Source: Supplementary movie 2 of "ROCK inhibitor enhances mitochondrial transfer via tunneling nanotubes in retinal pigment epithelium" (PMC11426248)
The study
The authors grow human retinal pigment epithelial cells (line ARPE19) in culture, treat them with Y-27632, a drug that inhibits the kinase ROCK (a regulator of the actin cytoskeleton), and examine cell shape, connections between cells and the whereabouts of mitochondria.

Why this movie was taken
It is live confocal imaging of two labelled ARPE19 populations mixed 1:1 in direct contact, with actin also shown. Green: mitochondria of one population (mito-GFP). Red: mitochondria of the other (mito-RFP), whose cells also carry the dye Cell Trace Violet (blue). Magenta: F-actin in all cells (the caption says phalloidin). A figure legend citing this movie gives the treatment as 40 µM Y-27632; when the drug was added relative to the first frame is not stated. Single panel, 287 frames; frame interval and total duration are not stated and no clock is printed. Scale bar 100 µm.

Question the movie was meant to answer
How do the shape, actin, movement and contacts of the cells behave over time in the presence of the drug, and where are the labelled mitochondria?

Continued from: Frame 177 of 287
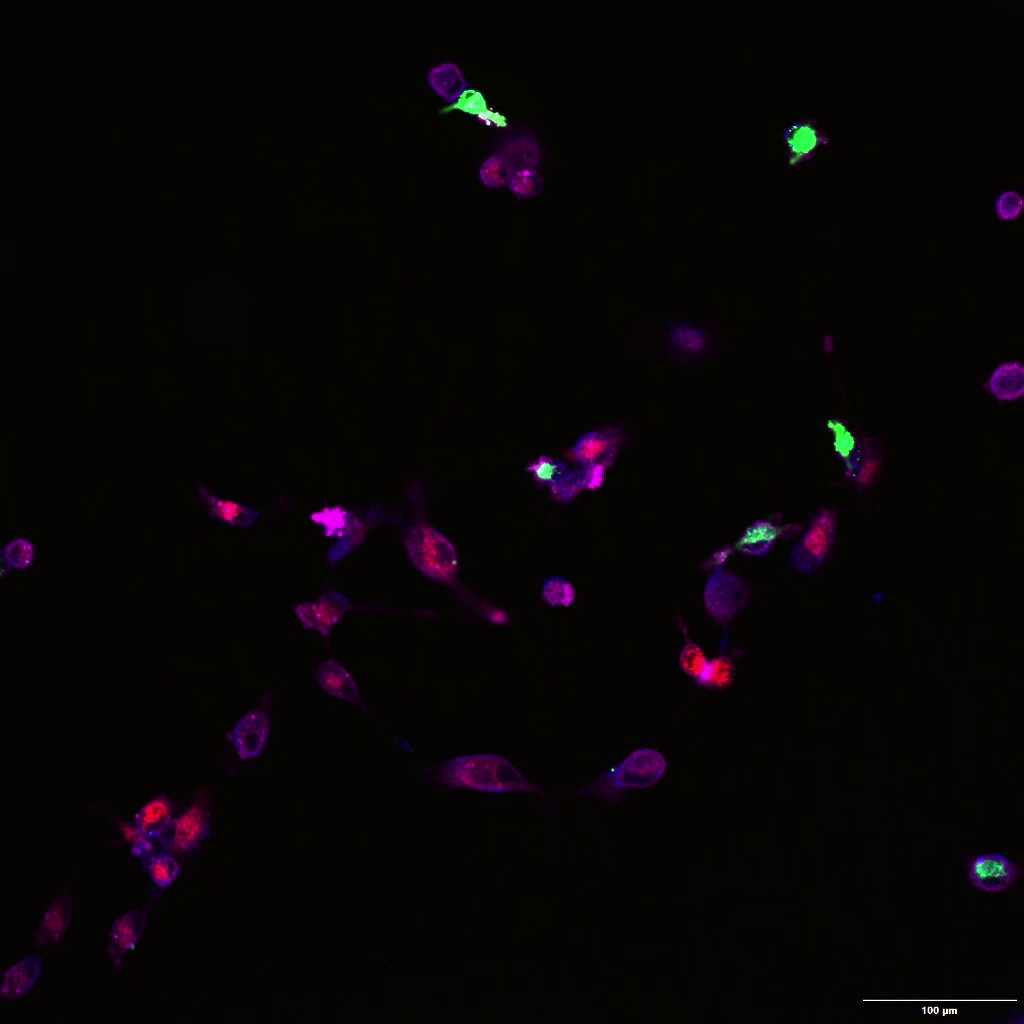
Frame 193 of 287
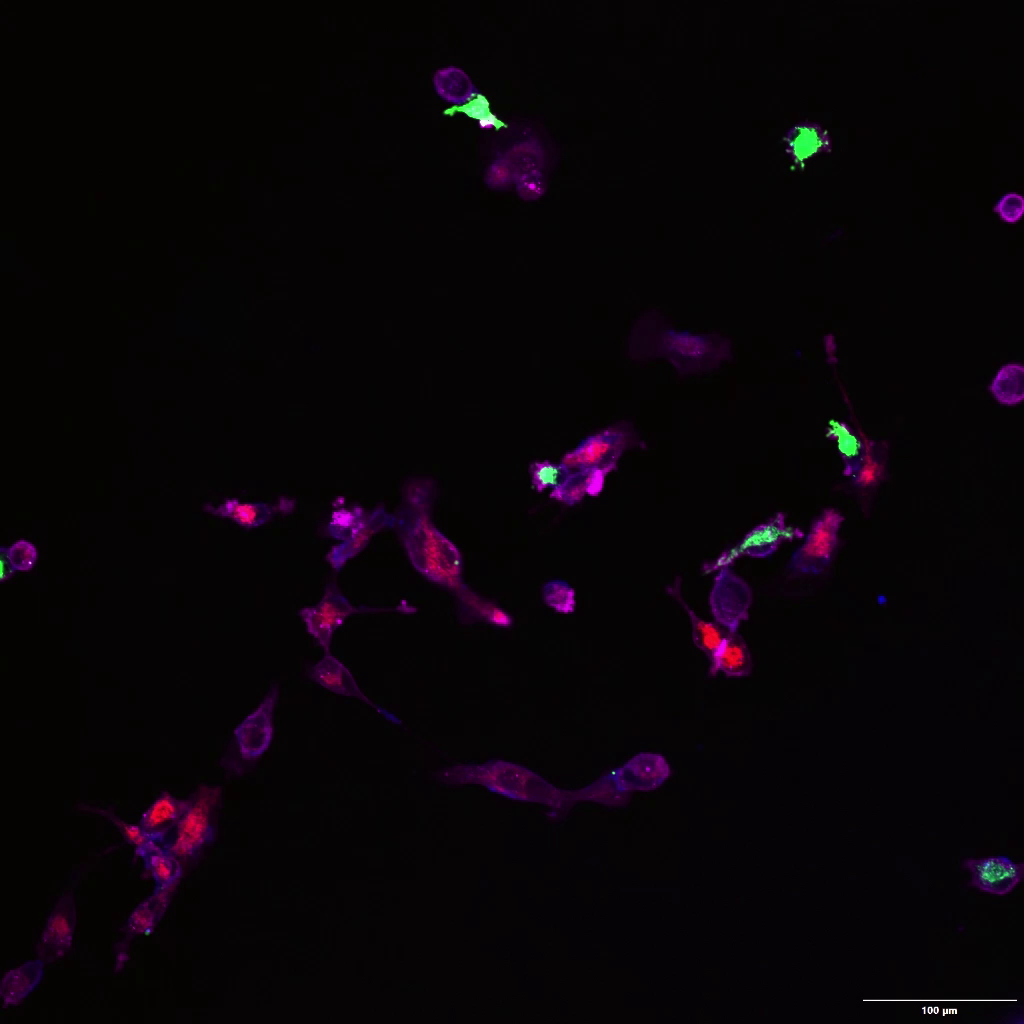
The mito-RFP daughters are respreading after division. Two mitochondrial masses stay separated by intense F-actin, so both inherited mitochondria, but complete separation is not visible. One daughter lengthens and forks the surviving arm, probably as actin assembly resumes at its tip. The pair shifts about 17 µm toward the violet-labelled neighbour without mito-RFP in its original cluster and comes to touch it; a thin violet-positive tail already linked them, so the pair may be moving along an existing connection.

Other cells also spread again: an isolated cell opens an F-actin sheet to about 65 µm, and the link between the doublet's two cells broadens. The filamentous mito-GFP cell regrows a process toward the same violet-labelled neighbour, from about 31 to 53 µm end to end, with beaded mito-GFP near the tip. This weakens the idea of a lasting field-wide withdrawal. By contrast, the long-lived strand between two mito-RFP cells begins to fail: its far end swells with F-actin and slips back about 15 µm.

The knobbly cell loses its rounded outline and breaks into dimmer beads, strengthening the reading of death, and F-actin-positive fragments scatter nearby at the same time. Tiny mito-GFP specks persist beside the doublet's rounded partner and on a mito-RFP cell. Both were there near the start, before arms formed, so they are not evidence of transfer through them.

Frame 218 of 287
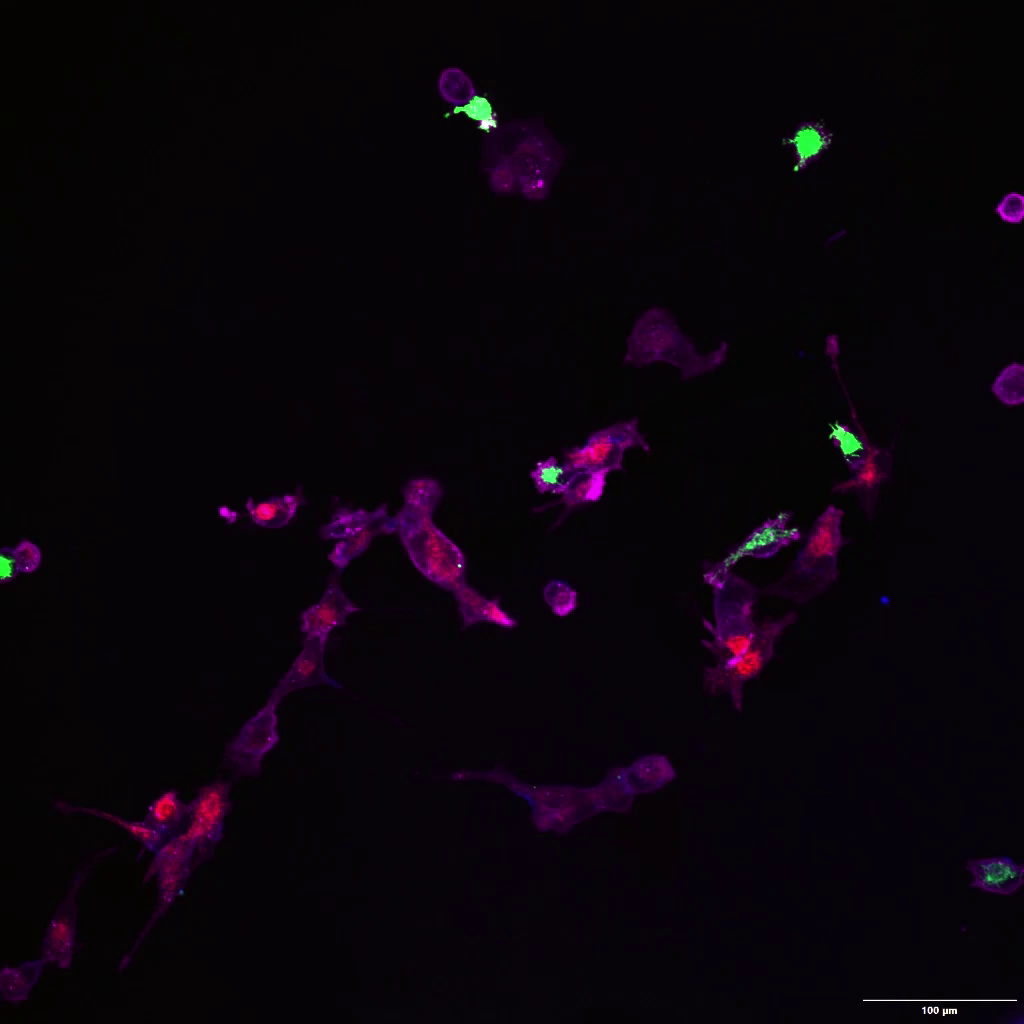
The daughters of the strong mito-RFP cell respread as one connected unit. They push out ragged F-actin arms on several sides, while the surviving old arm holds until late, then shortens to a stub. Their mitochondrial masses move from roughly 19 to 13 µm apart, and the intense F-actin between them shrinks to one side. The daughters may simply be overlapping, or the furrow may be regressing, which weak ROCK-driven contraction could favour; without a membrane or DNA marker this is unresolved.

Long links are now lost. The strand that joined two mito-RFP cells for much of the movie reels in: its free, F-actin-rich end retracts about 40 µm into one of them, which carries no visible mitochondria across. The cell below draws in its thin tail from the doublet, turns the other way and joins a neighbour, forming a chain to the large mito-RFP cluster. The doublet's flatter cell moves its bulk about 30 µm toward its rounded partner, leaving a thin tail, so their link broadens by body movement. One small mito-RFP cell rounds late, its mitochondria compacting, with an F-actin-rich tail tip trailing on a thin thread.

The long mito-GFP cell withdraws nearly all of its processes, from about 42 to 30 µm tip to tip. The filamentous mito-GFP cell keeps its process against the violet-labelled neighbour, with no visible gain there. The two old mito-GFP specks persist.

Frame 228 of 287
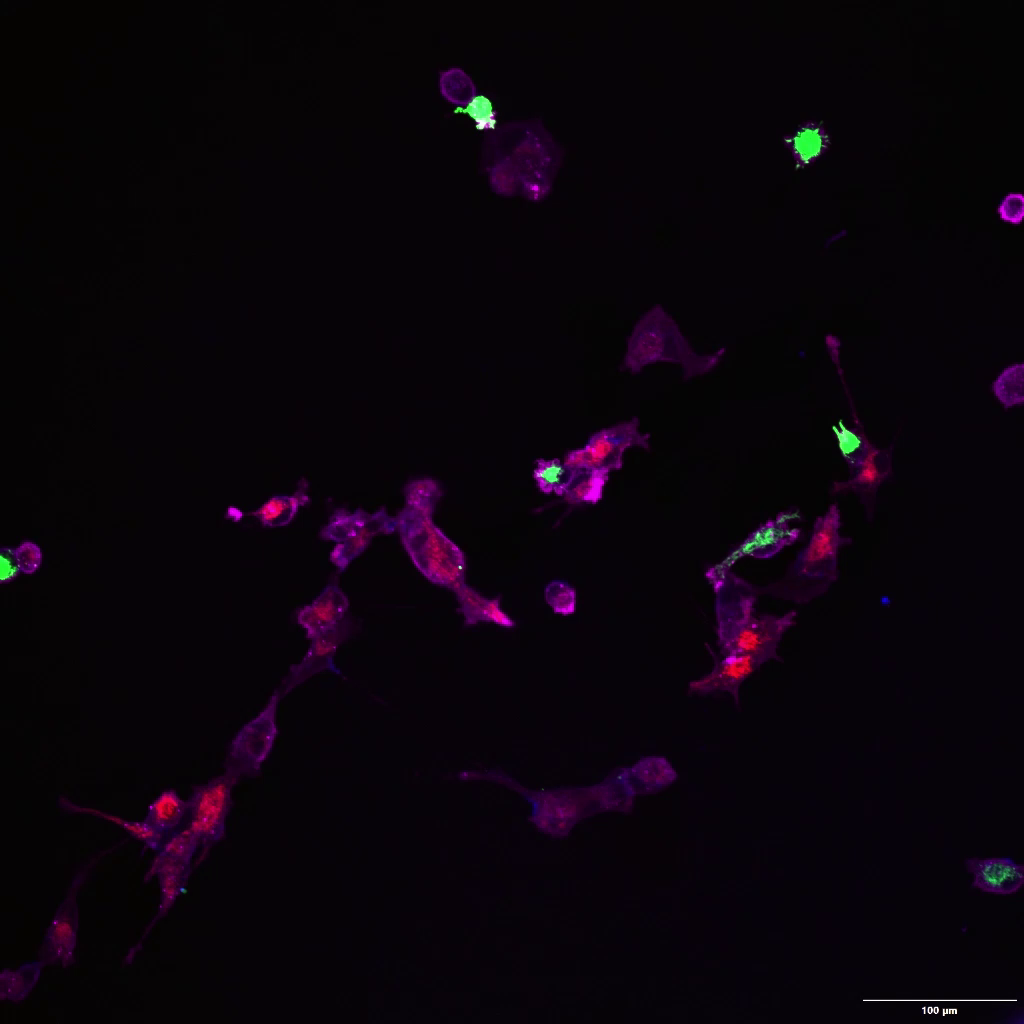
The daughters of the strong mito-RFP cell are separating and polarising along opposite directions. Their mitochondrial masses move from about 13 to 19 µm apart, one daughter pulls its ragged margin into a tapered arm on its free side, and the other keeps a broad pointed sheet. Mito-RFP reaches into the new arm. Actin assembly at each free edge probably draws the pair apart. This makes simple overlap likelier than furrow regression, although F-actin remains intense at one side of their junction and full abscission is still unproven.

The small mito-RFP cell re-elongates and its compact mitochondria spread out again, so its rounding was transient. Its F-actin-rich tail tip stays tethered by the thin thread and moves with it.

In the chain, one mito-RFP cell shifts its bulk about 18 µm toward the next cell, stretching the link behind it into a thin neck. The cell that once had long mito-GFP processes is now almost round, about 28 µm across with its remaining stubs. The filamentous mito-GFP cell still touches its violet-labelled neighbour with a process of beaded mito-GFP, and the neighbour shows no gain.

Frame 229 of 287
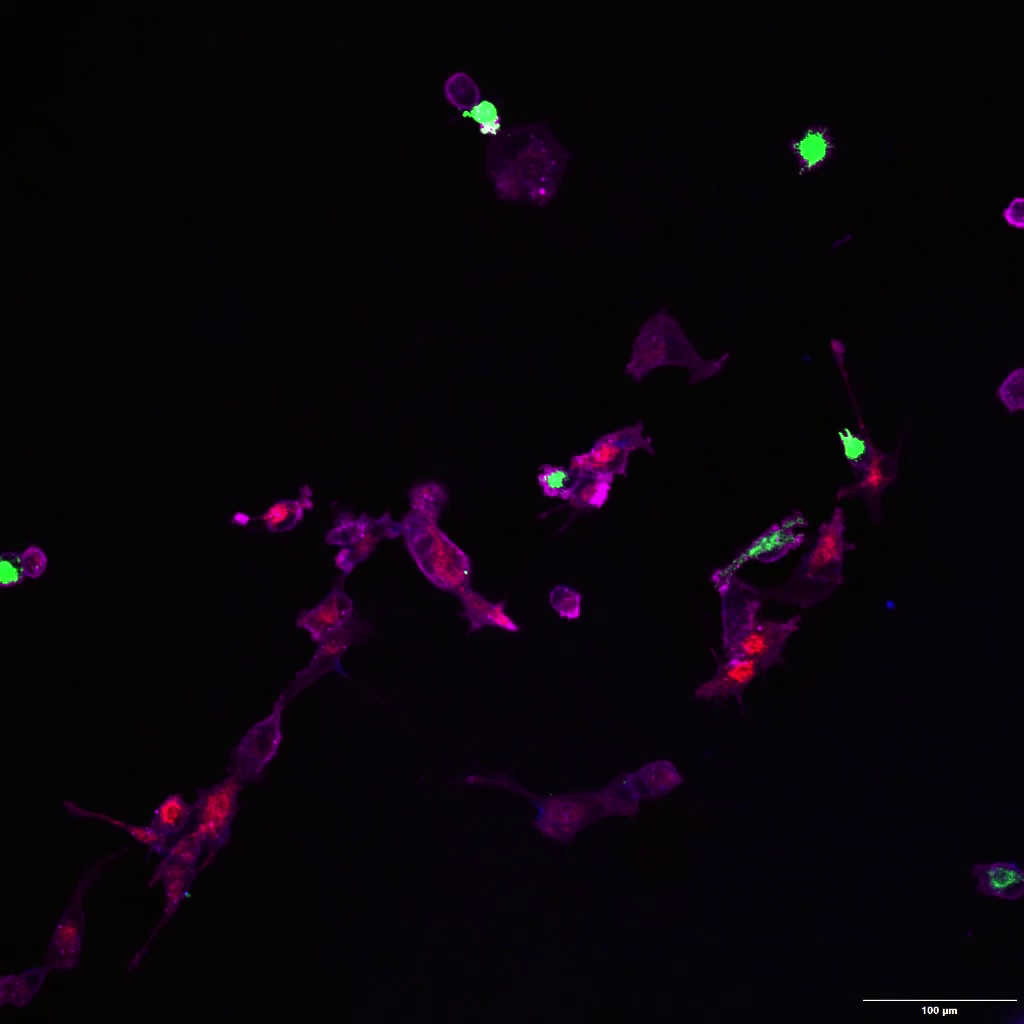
The cells hold their architecture over this single step. Every attached cell moves about 4 µm in the same direction with its neighbours unchanged, so this is a shift of the field, not migration. Allowing for it, the daughters of the strong mito-RFP cell keep their mitochondrial masses about 19 µm apart, so the separation seen earlier neither advances nor reverses. Their tapered arm and pointed sheet also persist.

The chain keeps its thin neck, the small mito-RFP cell its tethered tail tip, and the filamentous mito-GFP cell its apparent contact with the violet-labelled neighbour. Arm remodelling under ROCK inhibition is therefore slow compared with one frame. The two short prongs on the mito-GFP cell beside a mito-RFP neighbour look slightly shorter, but this is within the flicker of such edges. Any change in thin sheets and tails probably reflects a small focus change accompanying the shift, rather than F-actin loss. No new mitochondrial transfer is visible.

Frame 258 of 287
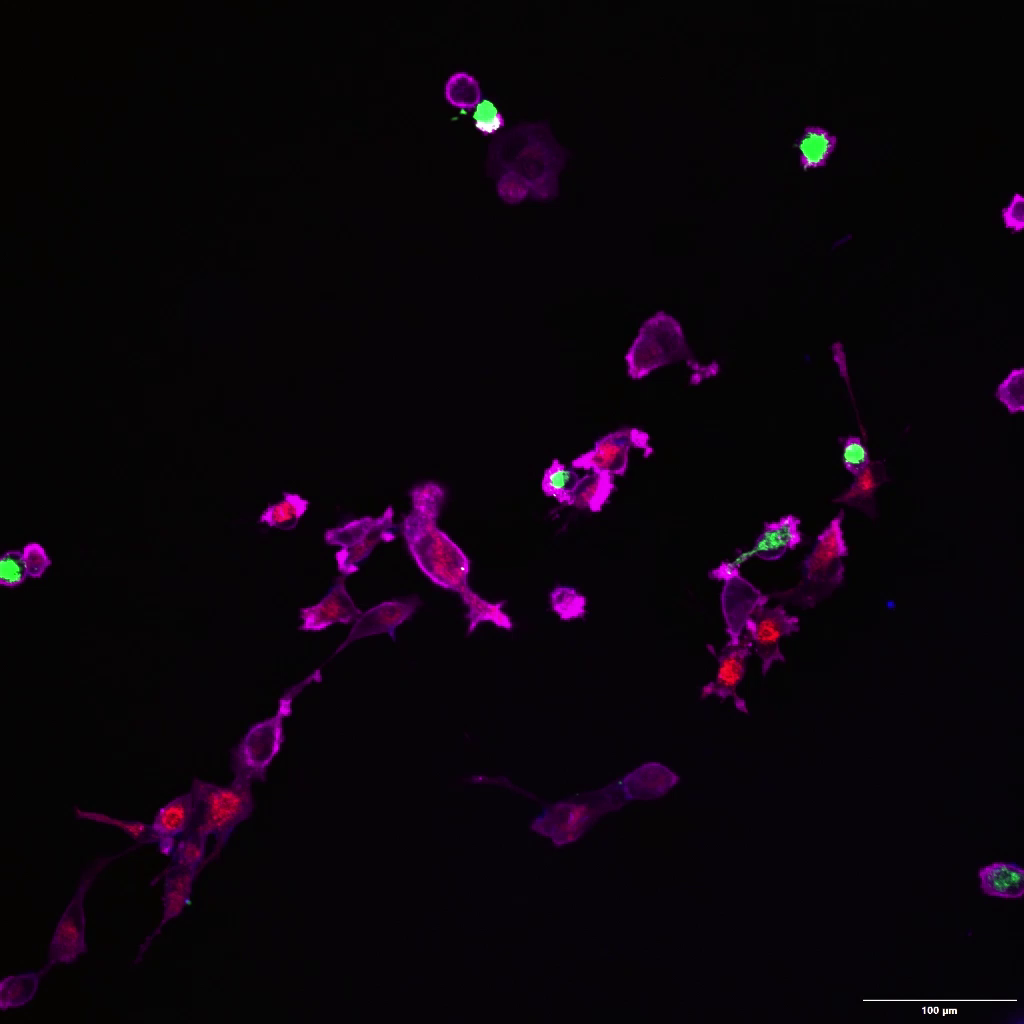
The two mito-RFP daughters move apart, each keeping its own mitochondria: the masses go from about 19 to 34 µm apart early, then hold near 36 µm as the bodies become distinct. F-actin between them, and where both touch the violet-labelled neighbour, breaks into beads, probably as old contacts are dismantled. Furrow regression is now unlikely, although a thin bridge could persist unseen.

In the chain, the mito-RFP cell crawls about 40 µm onward, drawing its link into a thin thread studded with F-actin beads, so an existing connection is again stretched rather than newly grown.

Later, F-actin rises unevenly and margins turn lumpy. In the large isolated cell, mean signal nearly doubles while its spread area hardly changes, and its arm shrinks to knobs; the doublet and the trio stay dim. The small mito-RFP cell reels in its tethered tail tip, and a pronged mito-GFP cell rounds. The filamentous mito-GFP cell draws in branches on its far side while its process narrows. Recovering contractility, imaging stress or extra probe entering damaged cells could contribute. The former long mito-GFP cell rounds to about 22 µm and leaves small mito-GFP-positive fragments where its process was withdrawn, but none visibly enters a neighbour.

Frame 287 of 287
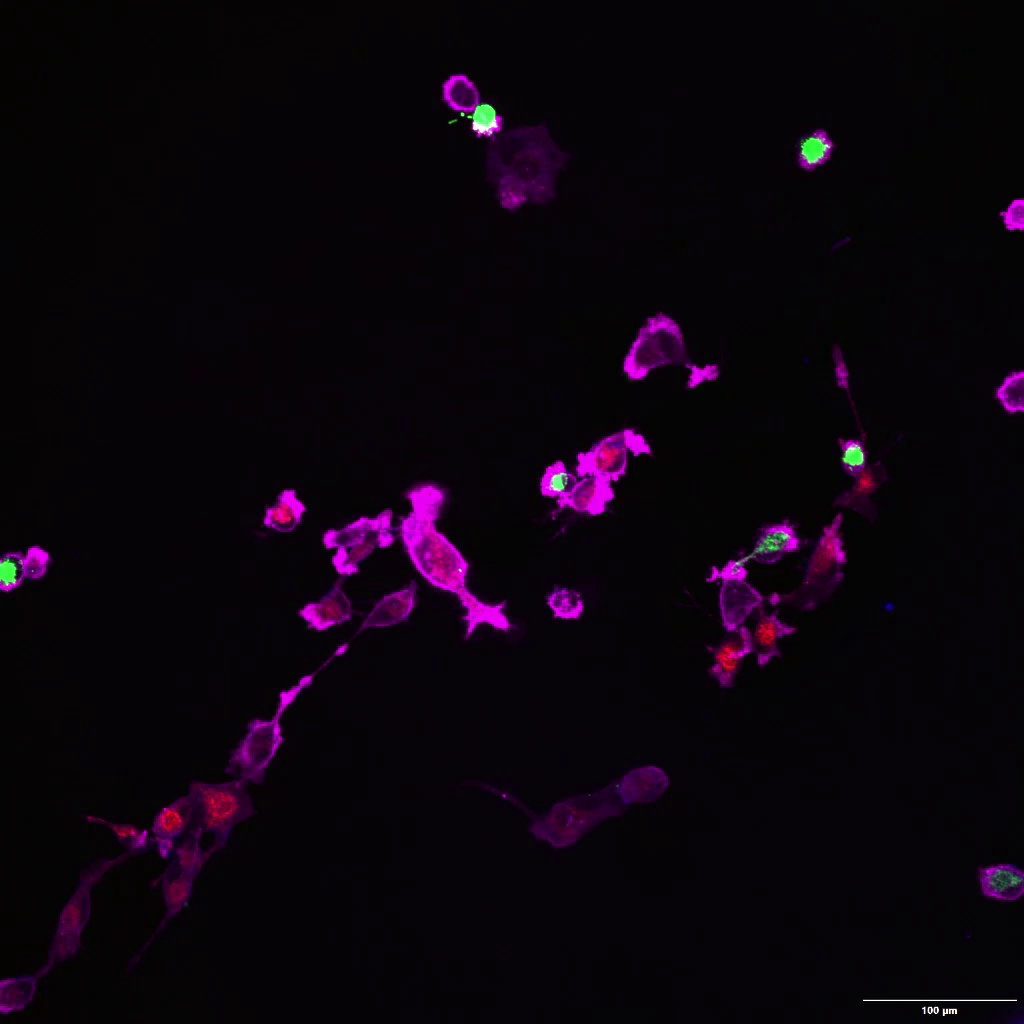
The cells end the movie with lumpy edges and F-actin increasingly concentrated at their margins while most bodies barely move. The brightening is uneven: the most strongly marked cells grow brighter without shrinking, and dim cells stay dim. Cortical actin is probably accumulating, but recovering contractility, imaging stress or greater probe entry could all explain it. One isolated compact cell shows the extreme: after its F-actin signal saturates, it throws out clear blebs within about two frames, loses its mito-RFP and collapses to a beaded ring, so it is very probably dying.

In the chain, the thread persists and becomes more F-actin-rich, while one bead travels steadily about 23 µm along it toward the crawling mito-RFP cell. Probably actin-rich cytoplasm is being drawn up the tail; no mitochondrial label is visible in the bead. Elsewhere, a mito-RFP cell keeps a thin process with faint mito-RFP signal pointing at the violet-labelled neighbour without mito-RFP, ending in an F-actin-rich bead; that neighbour shows no mito-RFP gain.

The lower mito-RFP daughter reels in its far arms and shifts back toward its sister, so their mitochondrial masses close from about 36 to 30 µm. The filamentous mito-GFP cell shortens from about 52 to 45 µm and dims by about a third, perhaps through bleaching or focus, as its neighbour shows no gain. Mito-GFP fragments persist outside the rounded mito-GFP cell.

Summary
ARPE19 cells shape themselves by balancing actin-driven protrusion against actomyosin contraction, which ROCK supports. Times are frame numbers because the interval is unknown. At frame 1 the cells are sparse and mostly round, with cortical F-actin. From about frame 6 they flatten, and by frames 13-91 many carve their sheets into branched, neuron-like arms by withdrawing membrane between persistent arms, while actin probably extends the tips. Low myosin tension would favour this.

Contacts form when arms meet, and thin links arise when touching cells move apart (frames 47-91). Some bodies later advance, leaving tails (frames 111-140). Links and arms still collapse: one strand lasts from about frame 47 but retracts by frame 218. One strong mito-RFP cell withdraws its arms, rounds and divides (frames 140-177); both daughters inherit mito-RFP and move apart by frame 258. By frame 287 several cells have lumpy, F-actin-rich edges, a chain of cells remains joined by a beaded thread, and two cells have probably died.

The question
The movie answers this partly. Cells spread, grow arms (frames 26 and 91), form, stretch and lose contacts (frames 91, 193 and 218), then gather F-actin at their margins (frame 287). Body movement is slow: the strong mito-RFP cell creeps about 50 µm between frames 26 and 118. Its mito-RFP is densest around the nucleus but extends 50-60 µm along some arms (frames 91-111) and returns when they retract. Mito-GFP fills other processes (frame 91). One mito-GFP speck comes to lie inside a touching mito-RFP neighbour (frame 61) and travels with it, up to 19 µm from the mito-GFP mass, until the cells slide together again. It is a candidate transfer at a direct contact, but a whole mitochondrion, an engulfed fragment and surface debris cannot be distinguished. Two other specks sat beside or on mito-RFP cells from the start. No mitochondrion is caught crossing a long process, and most long links join mito-RFP cells, where exchange would be invisible. In the paper's companion movie without the drug, cells stay round for 100 frames, which fits a drug effect. However, neither the interval nor the time since plating is stated, and that movie has no actin label, so the effect's size and speed cannot be established.

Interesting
1. One cell divides despite the drug, with intense F-actin between its daughters (frames 177-193), and they separate slowly. Enough contractility remains for furrowing, perhaps through other kinases or incomplete inhibition. Division is near certain; delayed abscission is a guess. Timing divisions with DNA, membrane and phospho-myosin labels, with and without drug, would test it.

2. F-actin signal rises unevenly late on (frames 237-287), while the spread area of the brightest cells does not shrink. Two cells that saturate most strongly then fall apart (frames 162-193 and 279-287). Damage may admit more probe, since phalloidin is described as membrane-impermeable [PMC13504987], or ROCK activity may recover, or light may stress cells. The brightening is clear, its cause uncertain. A viability dye, reduced light, fresh drug and an expressed actin reporter would separate these.

3. A mito-GFP speck appears inside a mito-RFP cell after broad contact rather than through a long process (frames 46-61), so close contact or engulfment may move mitochondria more readily than the arms do. I am fairly sure the speck travels with the mito-RFP cell, and unsure that it is inside it or functional. Three-dimensional imaging, a recipient membrane label, a lysosome marker and a membrane-potential dye would test it.

